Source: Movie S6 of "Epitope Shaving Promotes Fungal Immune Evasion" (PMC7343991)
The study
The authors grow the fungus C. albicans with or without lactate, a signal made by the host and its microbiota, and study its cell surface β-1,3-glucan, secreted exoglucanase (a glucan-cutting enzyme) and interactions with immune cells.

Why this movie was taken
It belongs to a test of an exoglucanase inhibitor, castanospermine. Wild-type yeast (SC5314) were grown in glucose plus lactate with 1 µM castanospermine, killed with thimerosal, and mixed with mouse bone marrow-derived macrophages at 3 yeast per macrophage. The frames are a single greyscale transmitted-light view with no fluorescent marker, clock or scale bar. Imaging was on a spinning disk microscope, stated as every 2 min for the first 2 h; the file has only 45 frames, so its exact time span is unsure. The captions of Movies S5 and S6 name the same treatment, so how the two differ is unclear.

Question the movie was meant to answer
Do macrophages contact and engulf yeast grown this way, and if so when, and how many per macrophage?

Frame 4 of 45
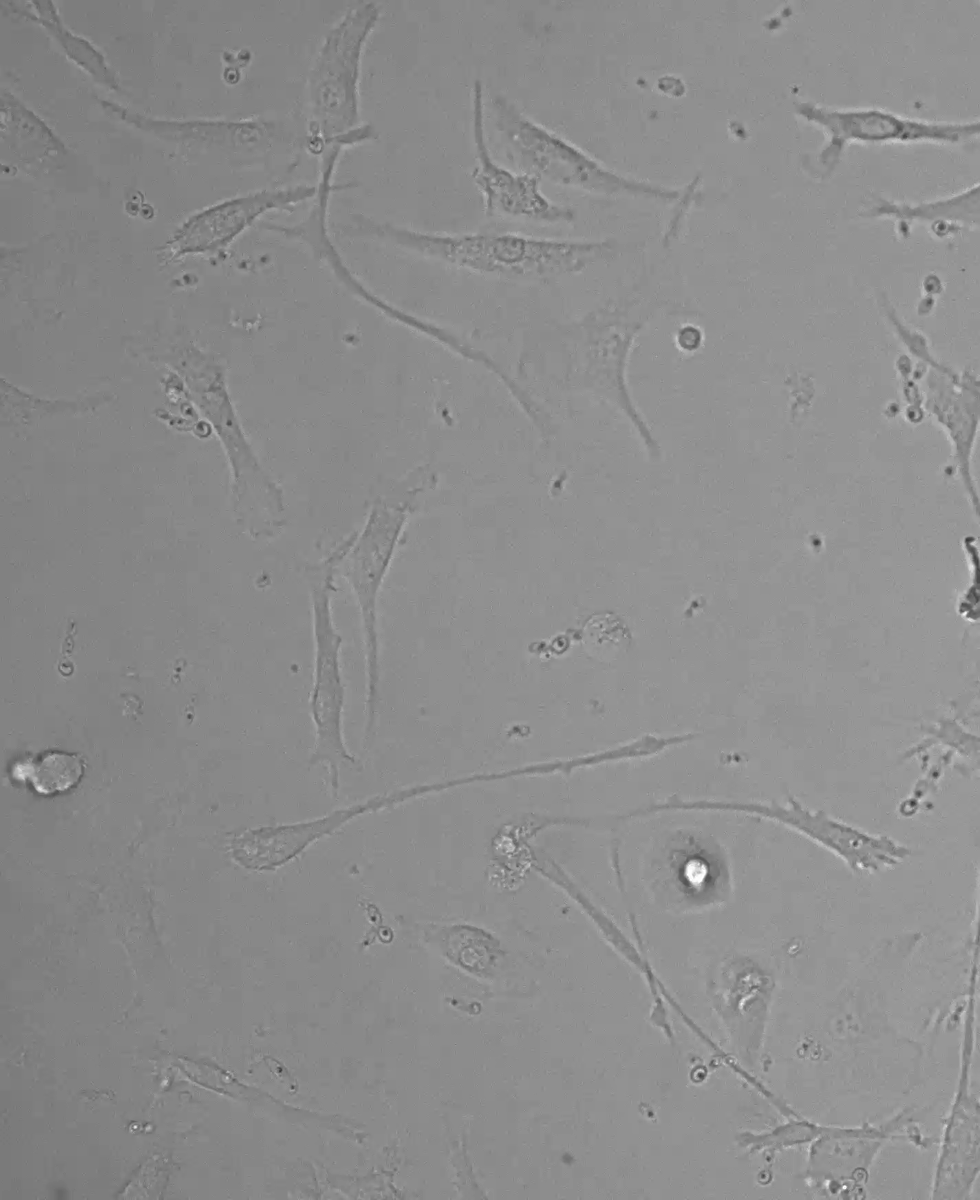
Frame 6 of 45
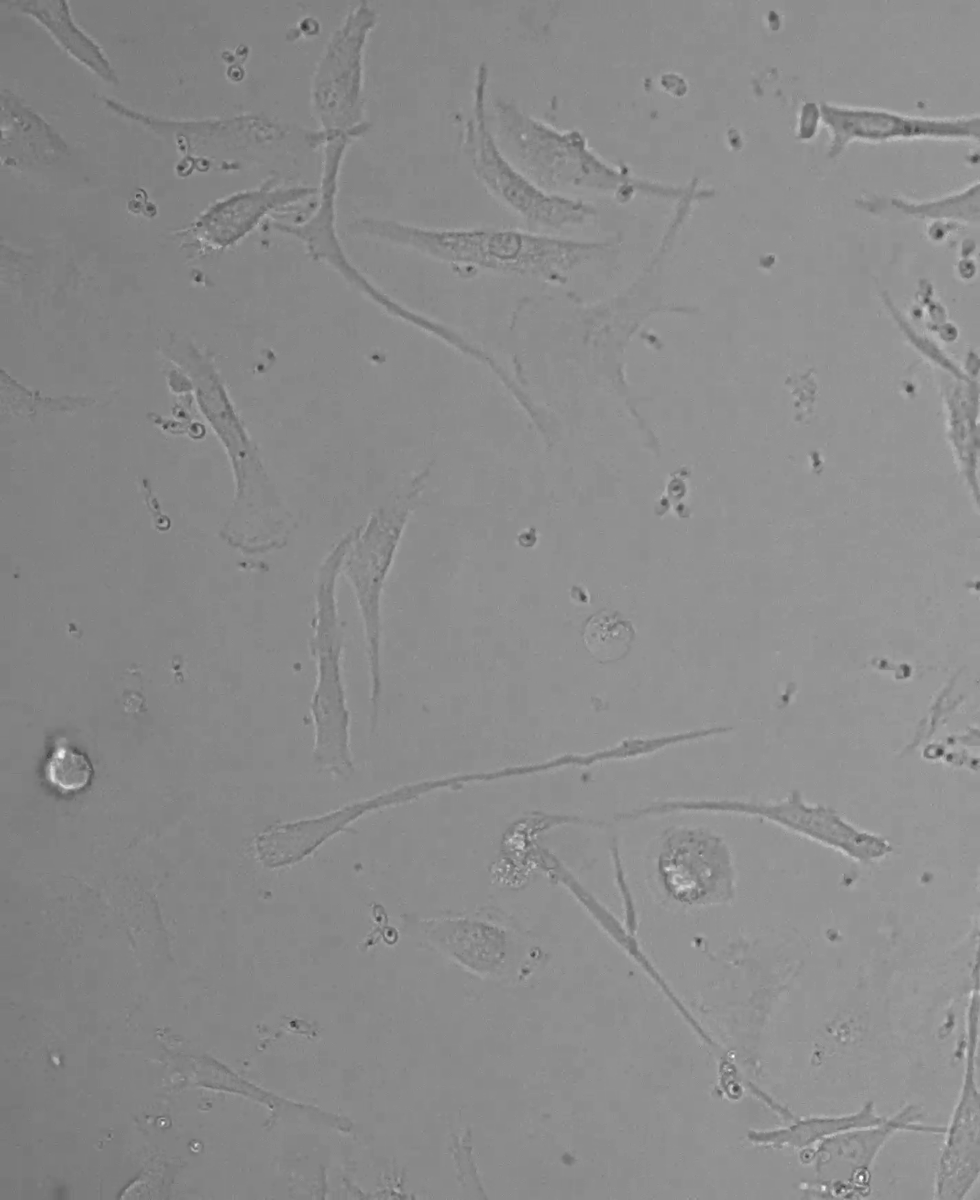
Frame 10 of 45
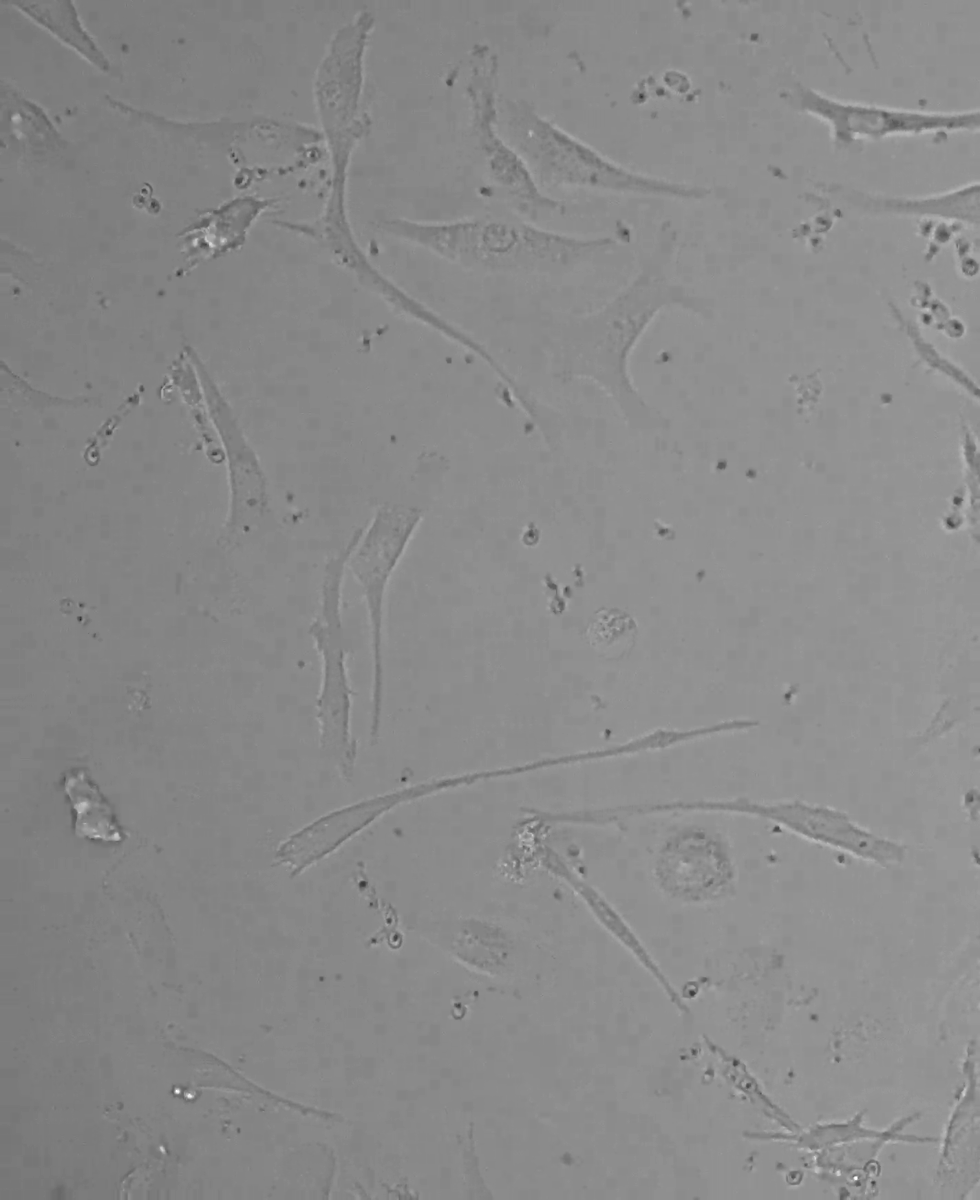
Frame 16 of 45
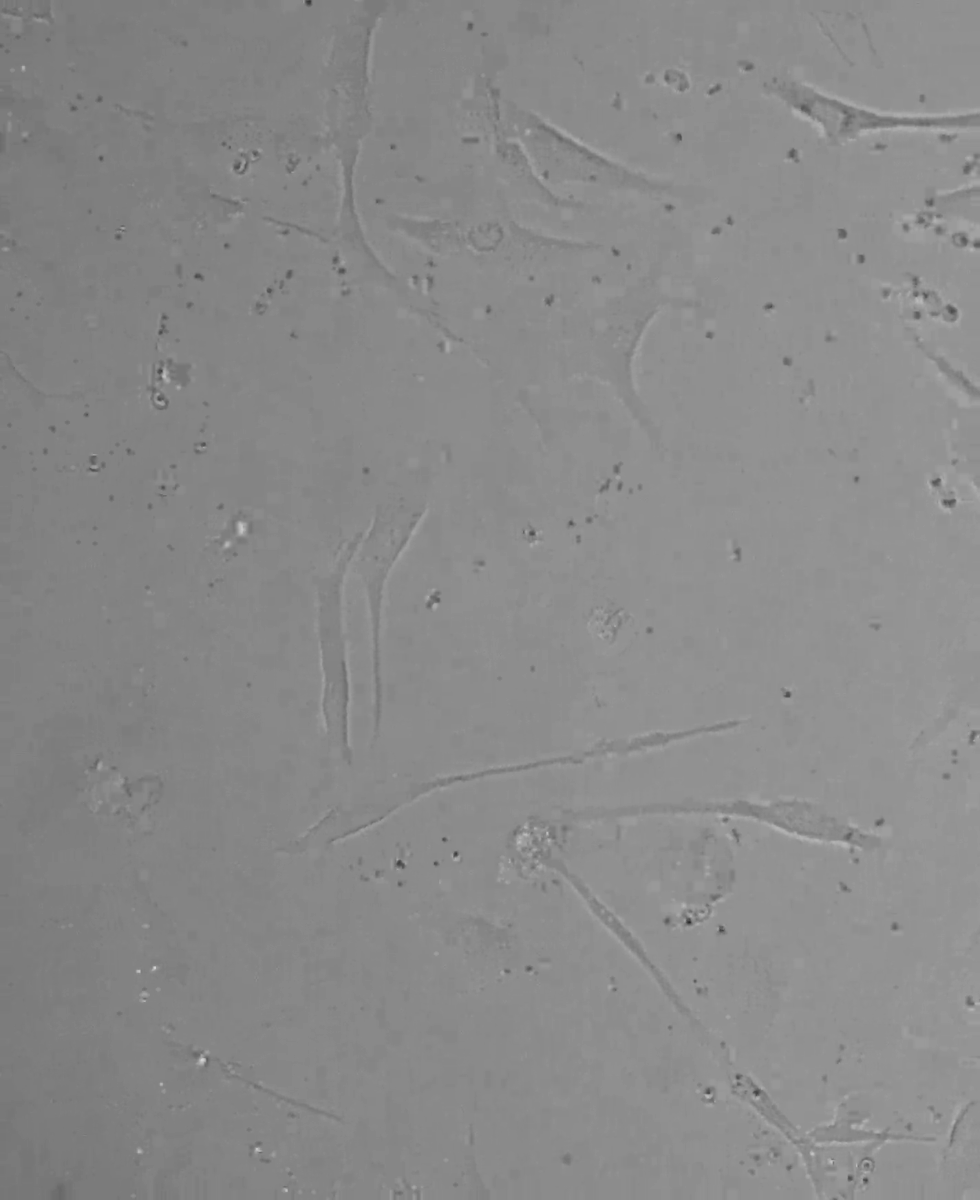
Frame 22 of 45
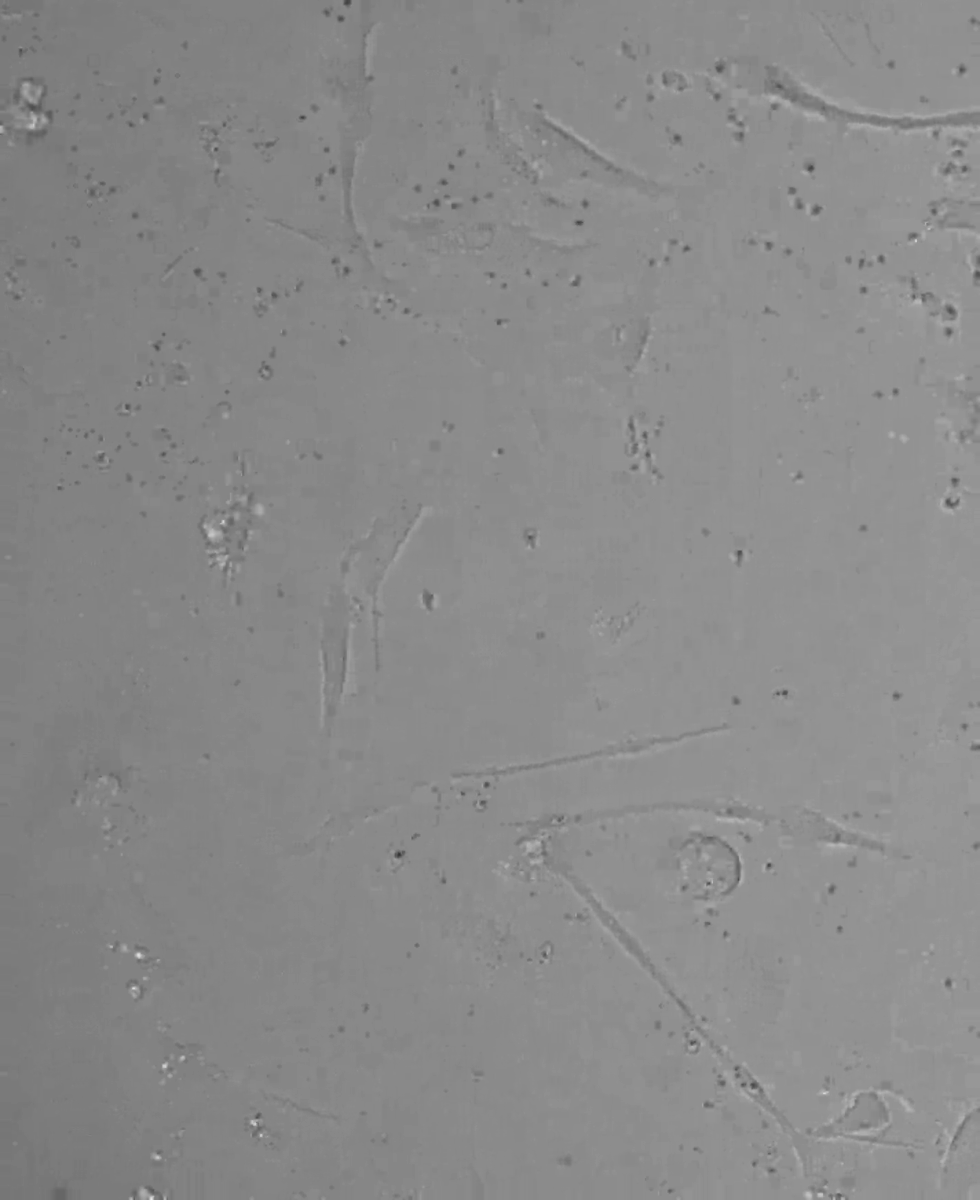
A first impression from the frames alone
A yeast chain is captured on a broken process, carried along it, then lost in one frame. Frames: a chain lands across the process, which parts at that point. The thickened stub then outlines the yeast on both sides (about frames 11-12). The filled bulge persists and slides toward the lower cell until frame 33. At frame 34 the process is thin, and it opens a gap soon after. Established: phagocytosis is mostly described at the cell body or leading edge, and macrophages can expel Candida without lysis. Inference: a process may capture and transport prey, and the loss may be delivery, expulsion or a wrapping that never sealed. It is unknown whether the yeast caused the break. Loss of cargo and failure of the process come within a few frames of each other, so mechanical rupture is also possible.

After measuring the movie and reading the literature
Macrophage arm seems to grab yeast; fate unclear
In one event, a clump of dead yeast lands on a thin macrophage arm that parts there, the thickened arm end appears to surround some of it and they later move toward the lower cell, but the movie cannot show whether the yeast were inside or where they went.

Sealing of the yeast inside the cell, the cause of either gap and delivery to the lower cell are untested, and this is one event in one movie. None of the five other movies showed the full sequence, although they were searched by eye and not exhaustively.

Long, thin macrophage processes cross the field while killed yeast drift in. At frames 4-5 a clump lands on a process that still looks continuous. At frames 6-7 it parts just upstream. Gap contrast drops from about 23 to 9 while the picture there was being fully updated. The neighbouring part also thins gradually, so a tilt out of focus is possible. Contact comes first, but two overlapping cell tips that separate would look the same.

The lower stub thickens and outlines several bodies on both sides by frames 11-12. They stay about 15 frames and survive the complete redraw at frame 26. This favours enclosure, but one transmitted-light plane cannot separate engulfed yeast from yeast lying on the process. The process also looks continuous again by frames 30-32.

The bodies then advance about 70 pixels in frames 28-33 with no stage drift. Several measurements weaken 'carried along'. The fork near the lower cell moves about 26 pixels the same way. A ringed yeast outside the process moves in parallel. One body is not detected for two frames, so identities are uncertain. Retraction or surface flow could drag both enclosed and attached yeast.

At frame 34 two faint spots lie farther toward the lower cell and a strong one lies to the side, where bystanders already were. Delivery, release and dispersal cannot be separated. A second gap starts at frame 33, well upstream. I first read it as compression loss, but control regions stay flat, most blocks were being updated and the gap does not return at frame 40. It is probably a real local change such as retraction, thinning or local defocus. It precedes the disappearance by one frame, so rupture stays open; no spill is seen.

Yeast were taken or held at slender cell ends in 2 of 5 other movies. The paper's figures for this assay, 7A and 5A, count yeast per macrophage only. The nearest paper I opened shows microglia engulfing at branch tips and carrying phagosomes to the cell body. What is left is a different setting and an unproven parting and rejoining. The likely reading is ordinary process-end capture, with an unknown ending.

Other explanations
1) Unsealed yeast bound to or lying over the process, moved by process retraction or surface flow: about 30%. For: outside yeast moves in parallel, fork moves. Against: two-sided outline for over 15 frames; farther bystanders show little net movement.
2) Process retraction or rupture, with cargo dispersed: about 12%. For: local gap starts at f33, one frame before the bodies become unresolvable; controls stay flat and it does not return at f40. Against: gap lies about 100 px or more upstream, and no release is seen.
3) Expulsion at f34: about 5%. For: strong body 27 px to the side. Against: bystanders were already on that side at f33; sealing was never shown.
4) Focus change or video artefact for most of it: about 3%. For: whole-movie detail decays in cycles. Against: parting, capture and cargo are present in well-updated frames.
Did the yeast cause the first parting? One event, contact precedes by 1-2 frames; two overlapping cell tips separating fits as well.

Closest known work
Nearest: PMC9674339 (opened, passages): zebrafish microglia form phagosomes at tips of branches averaging 20 µm and carry them to the cell body; about 40% of cups abort. Left as new: only the setting (cultured macrophages, killed yeast) and, unproven, parting at the landing site and later rejoining.
PMC2820528 (opened, passages): yeast-induced fungipods on human dendritic cells, similar on immature macrophages; rare with C. albicans. Differs: a new protrusion, not an existing long process.
PMC3791455 (opened, passages): filopodia hold E. coli; cites filopodia as pulling tentacles. Differs: bacteria not pulled inward.
PMC3430864 (opened whole): non-lytic expulsion of C. albicans in J774.1, <1%, not seen in primary macrophages. Differs: live, hypha-forming fungus.
PMC3305454 (opened, passages): stages of C. albicans uptake; non-viable cells engulfed faster.
PMC2518865 (search abstract only): virus moved along filopodia or retraction fibres.

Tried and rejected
My first draft blamed the second gap and the loss largely on compression. Rechecking checks goes against that: local contrast falls much more than field detail, controls are flat, and the gap does not return at f40. Withdrawn. Stage drift rejected. Codec freezing as cause of the first parting rejected. Saturated views not used. Tracks of the ringed yeast and one bystander jumped after f30. Grid-blockiness ratio uninformative. Looking for a process that vanishes and returns at the f26 redraw in S1/S4 gave no clean control because cells moved.

